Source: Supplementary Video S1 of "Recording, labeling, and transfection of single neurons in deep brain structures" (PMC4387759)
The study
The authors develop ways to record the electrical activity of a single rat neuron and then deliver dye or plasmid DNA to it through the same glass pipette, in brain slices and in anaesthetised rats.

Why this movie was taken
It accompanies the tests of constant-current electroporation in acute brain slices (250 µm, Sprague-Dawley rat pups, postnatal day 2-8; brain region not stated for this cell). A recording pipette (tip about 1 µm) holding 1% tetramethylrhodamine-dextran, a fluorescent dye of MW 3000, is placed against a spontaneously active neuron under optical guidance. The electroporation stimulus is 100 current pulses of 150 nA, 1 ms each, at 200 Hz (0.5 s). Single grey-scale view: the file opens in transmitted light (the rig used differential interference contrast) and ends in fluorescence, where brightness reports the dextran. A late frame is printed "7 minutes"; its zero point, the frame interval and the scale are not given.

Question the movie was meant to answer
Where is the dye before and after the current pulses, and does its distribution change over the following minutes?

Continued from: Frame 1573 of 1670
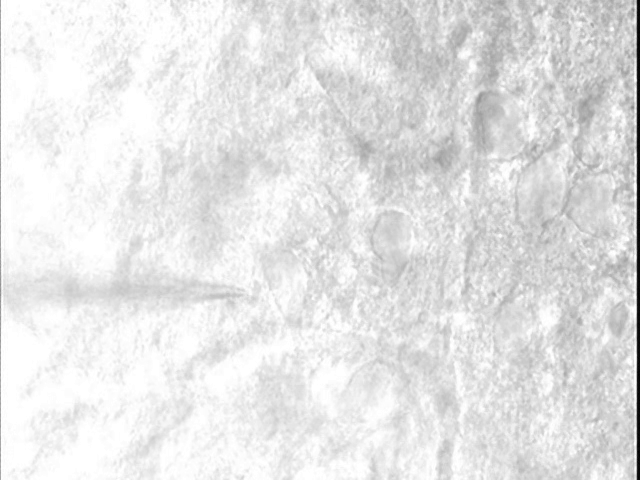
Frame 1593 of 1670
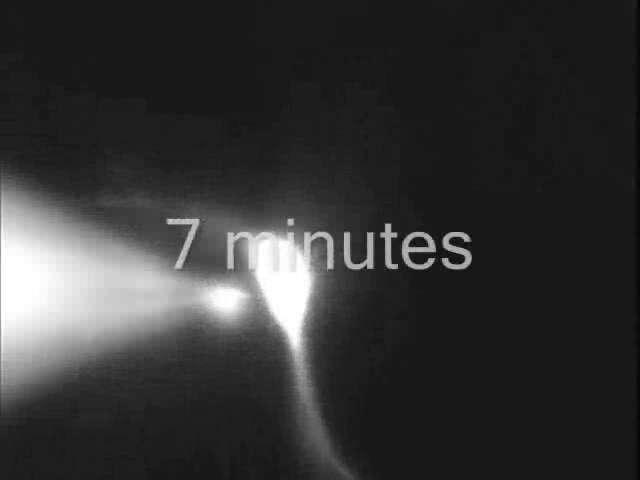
The neuron has kept its dextran, the strongest evidence so far that its membrane resealed. At the printed "7 minutes", probably counted from the pulses, the soma and curved process are already bright when fluorescence returns, and a fainter process again runs back from the opposite pole. Even in the first, dimmer views the soma far outshines the end of the pipette, so it is well loaded. It sits where the tapered profile lay in transmitted light, so that profile was indeed the filled cell.

A dark gap separates the soma from the tip, matching the withdrawal seen in transmitted light and making continued supply from the pipette unlikely. With pores still open, 3-kDa dextran should have drained substantially in minutes, yet no broad cloud surrounds the cell. Slow loss remains possible; the late brightening affects cell and pipette together and is probably a gain or exposure change, not uptake.

A small glowing spot sits at the end of the glass, just where the small dark body lay against the shank in transmitted light. It could be a fragment of dye-filled cell pulled away with the pipette, a little leaked dye, or dye in the lumen. Dye retention and smooth shape favour survival, but firing is untested here.

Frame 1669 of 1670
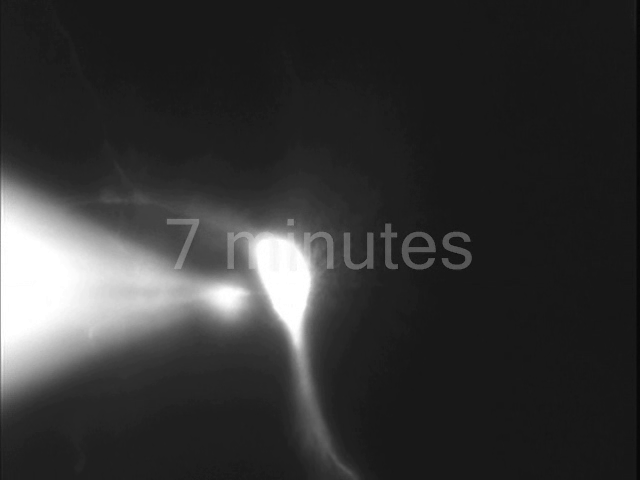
The neuron keeps its dextran steadily to the end of the movie, filling the soma, the curved process and the fainter one at the opposite pole, with no dimming, swelling or spreading halo. As the picture clears early on, a thin thread shows up, running away from that fainter process, probably a fine branch or perhaps the axon. It then stays unchanged, so it was revealed, not filled during this view. Dye had probably diffused this far in the preceding minutes, but altered focus and brightness prevent a firm comparison.

A faint point of glow reaches from the spot a short way toward the cell and ends where the glass tip ended in transmitted light, so it is probably dye in the finest part of the lumen. Dark space still separates it from the soma, with no visible strand of dye across the gap, so the pipette is clear of the cell, although a tether too thin to hold detectable dye cannot be excluded.

Dextran was thus confined to the pipette at first, entered one neuron abruptly, spread into its processes, and remained there at the printed "7 minutes". That supports resealing, though the saturated soma could hide slow loss and firing remains untested.

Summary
A neuron's membrane normally keeps a 3-kDa dextran out, until current from a nearby pipette opens transient pores. Only the printed clocks give real time. In transmitted light (frames 1-225), the pipette tip reaches into the outline of a faint tapered profile, later shown to be the target. In fluorescence (frames 525-629), dextran stays inside the pipette and no cell is labelled. At about frame 730 a speck lights up at the tip and grows into a filled soma within some 15-20 frames, presumably because the pulses, which are not marked, opened pores and drove dye in; if the video plays at about 30 frames per second in real time, this would match the 0.5 s train. Dextran then moves outward along a curved process, half-filling its near part by about frame 755 and the part at the field's edge by about 860, and into a fainter process at the opposite pole, as diffusion from the soma would do. Up to frame 1033 the far part still gains about 10% while the near part and soma slip slightly; sharper focus at 1037 reveals more of the processes. At the printed "5 minutes" (frames 1039-1573) the pipette has been withdrawn by almost one soma width and the cell keeps its outline without obvious swelling. At "7 minutes" (frames 1576-1669) soma and processes remain filled across a dark gap from the tip, which fits a resealed membrane.

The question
Dextran was confined to the pipette beforehand (frames 525-727), then entered a single neuron (from about 730) and spread into its processes (741-1037). It was still there at "7 minutes" (1576-1669), after the pipette had been withdrawn, with no broad extracellular cloud. The movie answers clearly where the dye goes and that it is retained. It answers only partly whether distribution changes over the following minutes: the early spread from soma to far process is plain and is still creeping outward when that view ends, but fluorescence is not shown continuously, the soma is saturated, and focus and brightness change, so slow loss or further distal filling by "7 minutes" cannot be measured. The pulses are not marked, so their causal role is inferred from the abrupt filling. Firing afterwards is untested.

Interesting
1. Only one neuron visibly fills, though other somata lie nearby. The effective field probably reaches just the touching membrane. Gap junctions could still be present: they pass molecules up to about 1 kDa [PMC11182087], and in neonatal mouse spinal cord Neurobiotin crossed between neurons where much larger dextran dyes did not [PMC6397217]. Confidence is high for no bright neighbour, low for coupling. Co-loading neurobiotin, then staining, would test it.

2. Fine hair-like extensions show on the soma's side away from the tip (from about frame 760 to 1037). They could be filopodia of an immature neuron, thin dendrites, or dye leaving through the far membrane. Confidence is low. Two-photon imaging with a membrane label, before and after pulses, would separate these.

3. A glowing spot sits at the end of the withdrawn pipette (frames 1576-1669), where transmitted light shows a small dark body that was not seen there before the pulses. It may be dye-filled cell material that stuck to the glass and tore away, although leaked dye or dye in the lumen could look alike. The soma also lies slightly nearer the pipette side than at 1037, but the tissue around it shifted the same way, so the slice probably relaxed as the glass withdrew; a pull on this cell alone is not needed. Confidence is moderate for the match between spot and body, low for its origin. Imaging a membrane dye during withdrawal, with recordings afterwards, would show adhesion and any harm.

